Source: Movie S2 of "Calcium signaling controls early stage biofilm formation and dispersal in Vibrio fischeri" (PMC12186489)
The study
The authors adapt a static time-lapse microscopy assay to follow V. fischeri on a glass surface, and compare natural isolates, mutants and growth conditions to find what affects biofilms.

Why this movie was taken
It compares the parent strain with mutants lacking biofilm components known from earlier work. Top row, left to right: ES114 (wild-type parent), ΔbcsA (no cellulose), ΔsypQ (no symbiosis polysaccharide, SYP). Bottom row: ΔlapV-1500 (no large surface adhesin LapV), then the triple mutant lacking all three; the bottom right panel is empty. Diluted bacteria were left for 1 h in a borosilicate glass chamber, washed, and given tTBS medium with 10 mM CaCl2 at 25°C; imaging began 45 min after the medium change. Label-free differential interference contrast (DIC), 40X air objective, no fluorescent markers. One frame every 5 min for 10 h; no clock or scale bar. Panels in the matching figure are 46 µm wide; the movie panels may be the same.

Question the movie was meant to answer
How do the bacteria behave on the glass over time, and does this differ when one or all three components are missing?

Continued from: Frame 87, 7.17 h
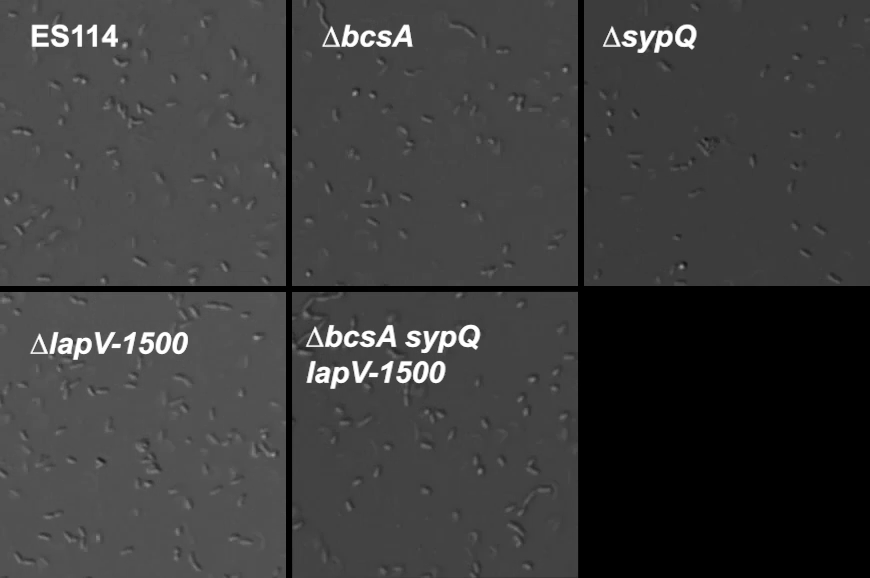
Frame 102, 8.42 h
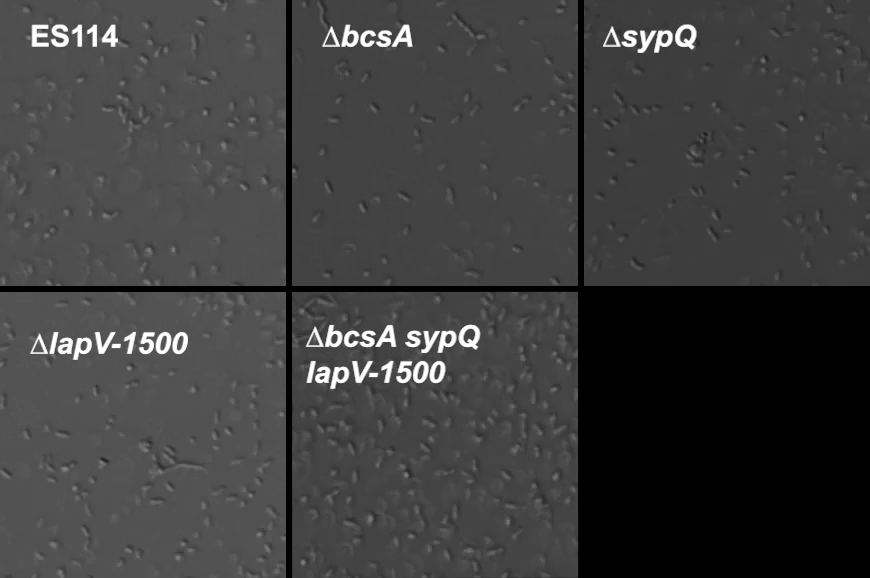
The triple mutant now breaks from the shared sparse state: short rods fill its open glass from about 8.08 h and cover it densely by 8.25–8.42 h, roughly doubling its cells. They are scattered across the field instead of spreading from a few clusters, so swimmers or sinking cells are probably settling faster than they leave. Cellulose, SYP and LapV are therefore not needed for this accumulation. ΔsypQ also roughly doubles, but from the lowest count of the five, while ES114 and ΔlapV-1500 change little. The triple mutant may simply have more cells in the medium above it, or a local patch of them.

Elsewhere turnover continues. ΔbcsA gains rods by 7.33 h, including a long, wavy filament or chain that lies differently in successive frames and soon leaves, and is sparse again by 8.42 h. The small knots in ES114, ΔsypQ and ΔlapV-1500 still hold. ΔsypQ's now includes a rounded, swollen body, perhaps a dying cell, so its persistence need not mean active attachment. A long filament lies against the ΔlapV-1500 knot at 8.42 h, perhaps caught from the medium. ES114's cells now look very short or end-on, consistent with slowed growth and pole attachment.

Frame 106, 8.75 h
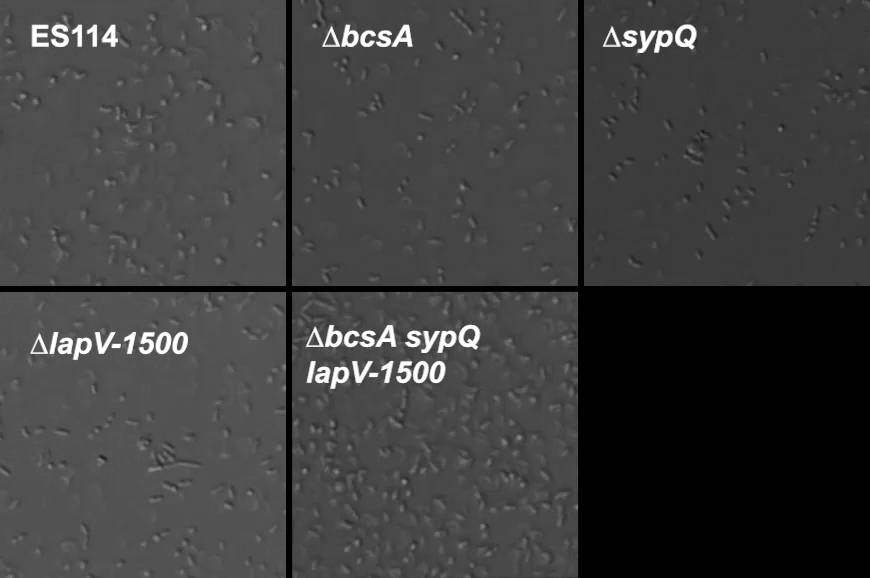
Exchange between glass and medium, not colony growth, still sets the cell numbers. The triple mutant stays densely covered but gains little more, while many of its short or end-on cells change position between frames. Arrivals and departures are probably now nearly balanced, so this is a crowded, mobile population rather than a cohesive biofilm. A few angled rods at its edge do stay put, so some cells hold without all three components.

In ΔlapV-1500, the long filament is missing from its resting place at 8.50 h, then lies against the same knot again by 8.58 h and stays. It was probably tethered at one end and swung up or aside, although release and recapture cannot be excluded. Such a flexible hold does not require LapV.

ES114 thins and then partly recovers around its small persistent group, and ΔbcsA gains a few rods. ΔsypQ keeps its knot and several fixed rods as others come and go. None rebuilds a colony.

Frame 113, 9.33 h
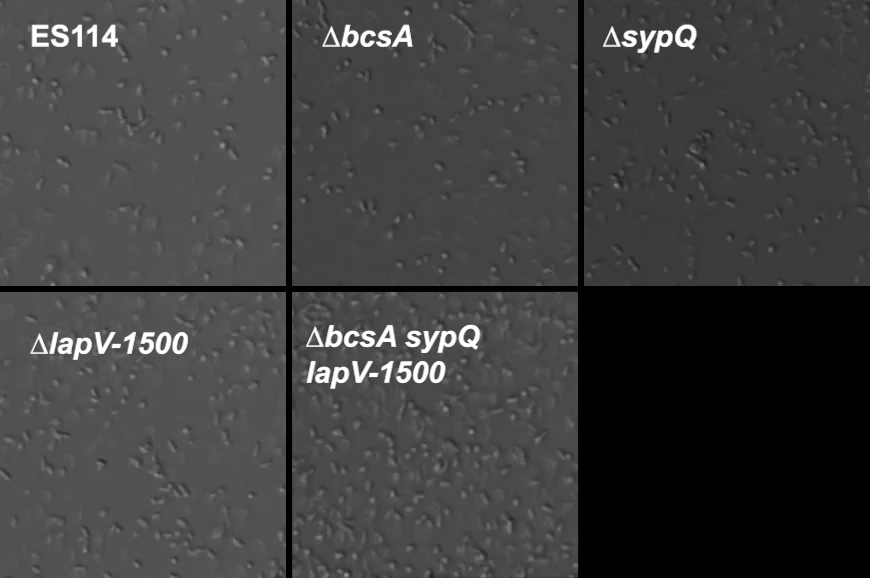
Cells from the medium keep exchanging with a small resident minority in every strain, and still no colony is rebuilt. ES114 shows this best: short or end-on cells increase by about a third to a half around its angular group of rods by 9.17–9.25 h, then the whole gain is lost five minutes later, while that group keeps its place. Division and death could not produce such a swing, so swimmers are probably touching down, some by one pole, and leaving. Blurred cells just above the glass are a likely source. A long, thin filament or chain reaches out from the ES114 group at 9.00 h and is gone by 9.08 h, so wild-type contacts can be brief too.

ΔlapV-1500's filament no longer lies in its place by 9.00 h. A thin line trails from the knot in another direction at 9.08 h only, so the filament may have swung before letting go. The hold was temporary, though the knot persists, loosened, as short cells gather around it. ΔbcsA thins by 9.25 h and partly recovers. ΔsypQ keeps its knot and gains short cells. The triple mutant remains densest despite a brief thinning at 9.08 h that is reversed within five minutes, which fits fast arrival and departure without cohesion.

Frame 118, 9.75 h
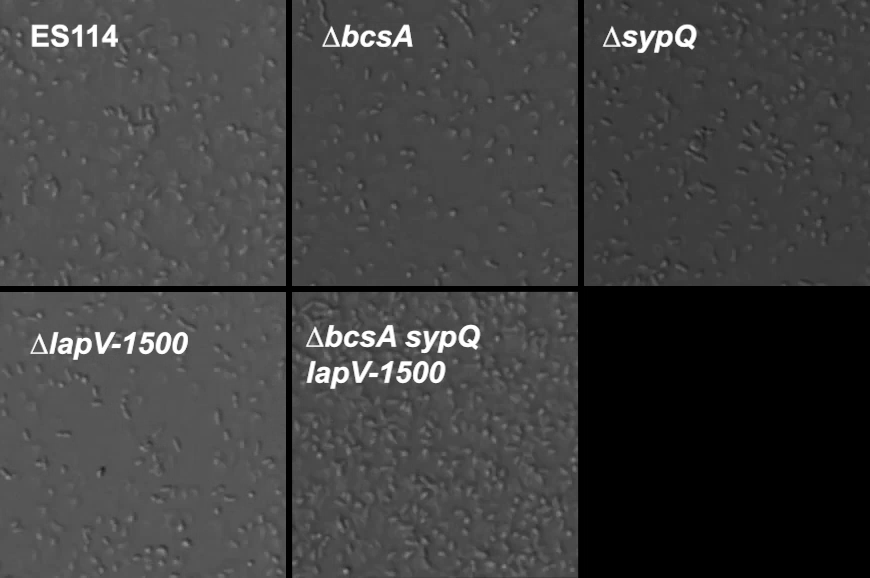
Settlement from the medium now outpaces release in most strains, with or without matrix components. Short cells accumulate on ES114's glass from about 9.50 h, mostly away from its persistent angular group, which itself picks up a few rods. ΔsypQ gains at least as many, spread unevenly across its field with a brief gathering beside its knot by 9.75 h, and the already crowded triple mutant fills in by about a further third. Many of the newcomers look blurred, as if standing on one pole or hovering just above the surface. The rise is too fast and too scattered for local division, so a dense swimming or sinking population is probably supplying it. Late accumulation is therefore not peculiar to the triple mutant, though that strain became crowded first.

The other two single mutants lag for now. ΔlapV-1500 loses some surrounding cells by 9.58 h, and its loosened knot shrinks to a few rods, while ΔbcsA fluctuates with at most a small gain. With one field per strain, these differences cannot be assigned to the missing components.

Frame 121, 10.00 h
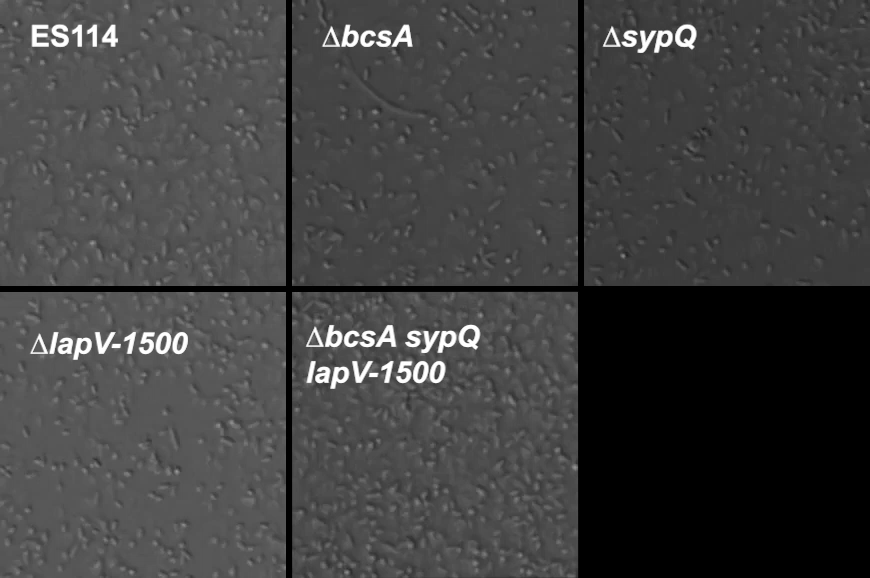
The movie ends with every strain gaining scattered cells in a reversible exchange between glass and medium, without a rebuilt colony. In the last 15 minutes ΔlapV-1500 gains about half again as many short cells across its field, at least as steep a rise as in ES114, and ΔbcsA gains about a third, so their lag at 9.75 h was a passing fluctuation. ΔsypQ and the triple mutant, already fuller, change little. Loss of the components therefore does not prevent late settlement. ES114 keeps a broad scatter of short, often blurred cells, probably pole-attached or hovering, while its angular group persists to 9.92 h and looks looser by 10.00 h.

The rods beside ΔsypQ's knot largely scatter by 9.83 h, so that gathering was brief, yet the knot itself holds. A long, smooth filament appears in ΔbcsA within the last five minutes, too fast for growth in place; it was probably an undivided cell caught from the medium, or the free end of the filament held at that edge swinging down.

The triple mutant remains the most crowded. Most of its cells keep shifting while a few angled rods at its edge stay fixed, so crowding here does not show cohesion, and limited holding needs none of the three components.

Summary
*Vibrio fischeri* colonizes the glass through cell division, settlement from the medium and release, and the balance among these shifts with time. A few founder rods per field (0.00 h) multiply into mostly flat clusters as elongating daughters push apart (3.42 h). Single cells already come and go, and rods that land nearby found satellite groups. From 4.67 to 5.00 h arrivals add to division, and fields outside the triple mutant's fill fast.

Between about 4.8 and 5.5 h all five strains shed most or much of their colonies. The triple mutant thins by 4.92 h, and ΔsypQ and ΔlapV-1500 by 5.08 h. ES114 loses about two-fifths of its rods by 5.25 h, then erodes until 6.25 h; ΔbcsA opens by 5.33 h and is sparse by 5.42 h. Losses within five minutes mean detachment, not death. A nutrient or oxygen cue is plausible but untested.

Afterwards isolated rods shorten by about 40%, and cells exchange with the medium around small persistent groups. Scattered cells crowd the triple mutant from about 8.1 h, and by 10.00 h numbers have risen in all five strains, without rebuilding cohesive colonies.

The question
The movie answers this largely: all five strains behave alike in outline. Cells lacking cellulose, SYP and LapV, singly or together, hold to glass, form clusters and then disperse, as the wild type does (0.00, 3.42 and 5.08 h, with ES114 and ΔbcsA following by 5.42–6.25 h). Some other means of attachment must therefore serve this early, reversible stage. It probably depends on calcium, since ES114 without added calcium stays scattered in a companion movie.

Whether the components modify this stage remains unclear. ES114 looked most compact near 2.4–3.4 h, but ΔlapV-1500 was nearly as compact. ES114 also released later than ΔsypQ, ΔlapV-1500 and the triple mutant, yet in four companion movies of the same study its sharpest loss falls anywhere from 4.8 to 5.5 h, which spans the mutants here. The triple mutant ended most crowded (8.42 and 10.00 h). With one field per strain, unequal founders and invisible matrix, these differences cannot be assigned to genotype.

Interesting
1. Colonies disperse nearly together, even without LapV, so shedding of that adhesin cannot be the common trigger. ES114 in four companion movies, and mutants lacking the protease LapG or the autoinducers, also release near 5 h, which argues against a chance jolt. Cells may sense falling oxygen or nutrients, or switch to swimming as c-di-GMP, which calcium raises through CasA [PMC8576532], declines. I am confident of the release but not its cause. Medium replacement before 4.8 h, oxygen measurement, a c-di-GMP reporter and flagellar mutants would test this.

2. Small groups outlast dispersal in ES114, ΔsypQ and ΔlapV-1500, a filament and a short chain stay fixed in ΔbcsA, and a few angled rods in the triple mutant. Another adhesin, pili or flagella may hold this minority, or the cells may be dormant or dying, since the groups hardly grow and ΔsypQ's contains a swollen body. Persistence is fairly certain, the mechanism unknown. Viability staining, tracking under flow and further adhesin deletions could separate these.

3. Rods shorten after dispersal, and scattered cells accumulate soonest in the triple mutant. Shortening probably reflects slower growth, though end-on cells exaggerate it late; accumulation may mean a denser swimming population or more settlement. I am fairly sure of both trends, but not of a genotype effect. Measuring cell length, medium density and settlement of labelled cells in mixed strains would separate these.

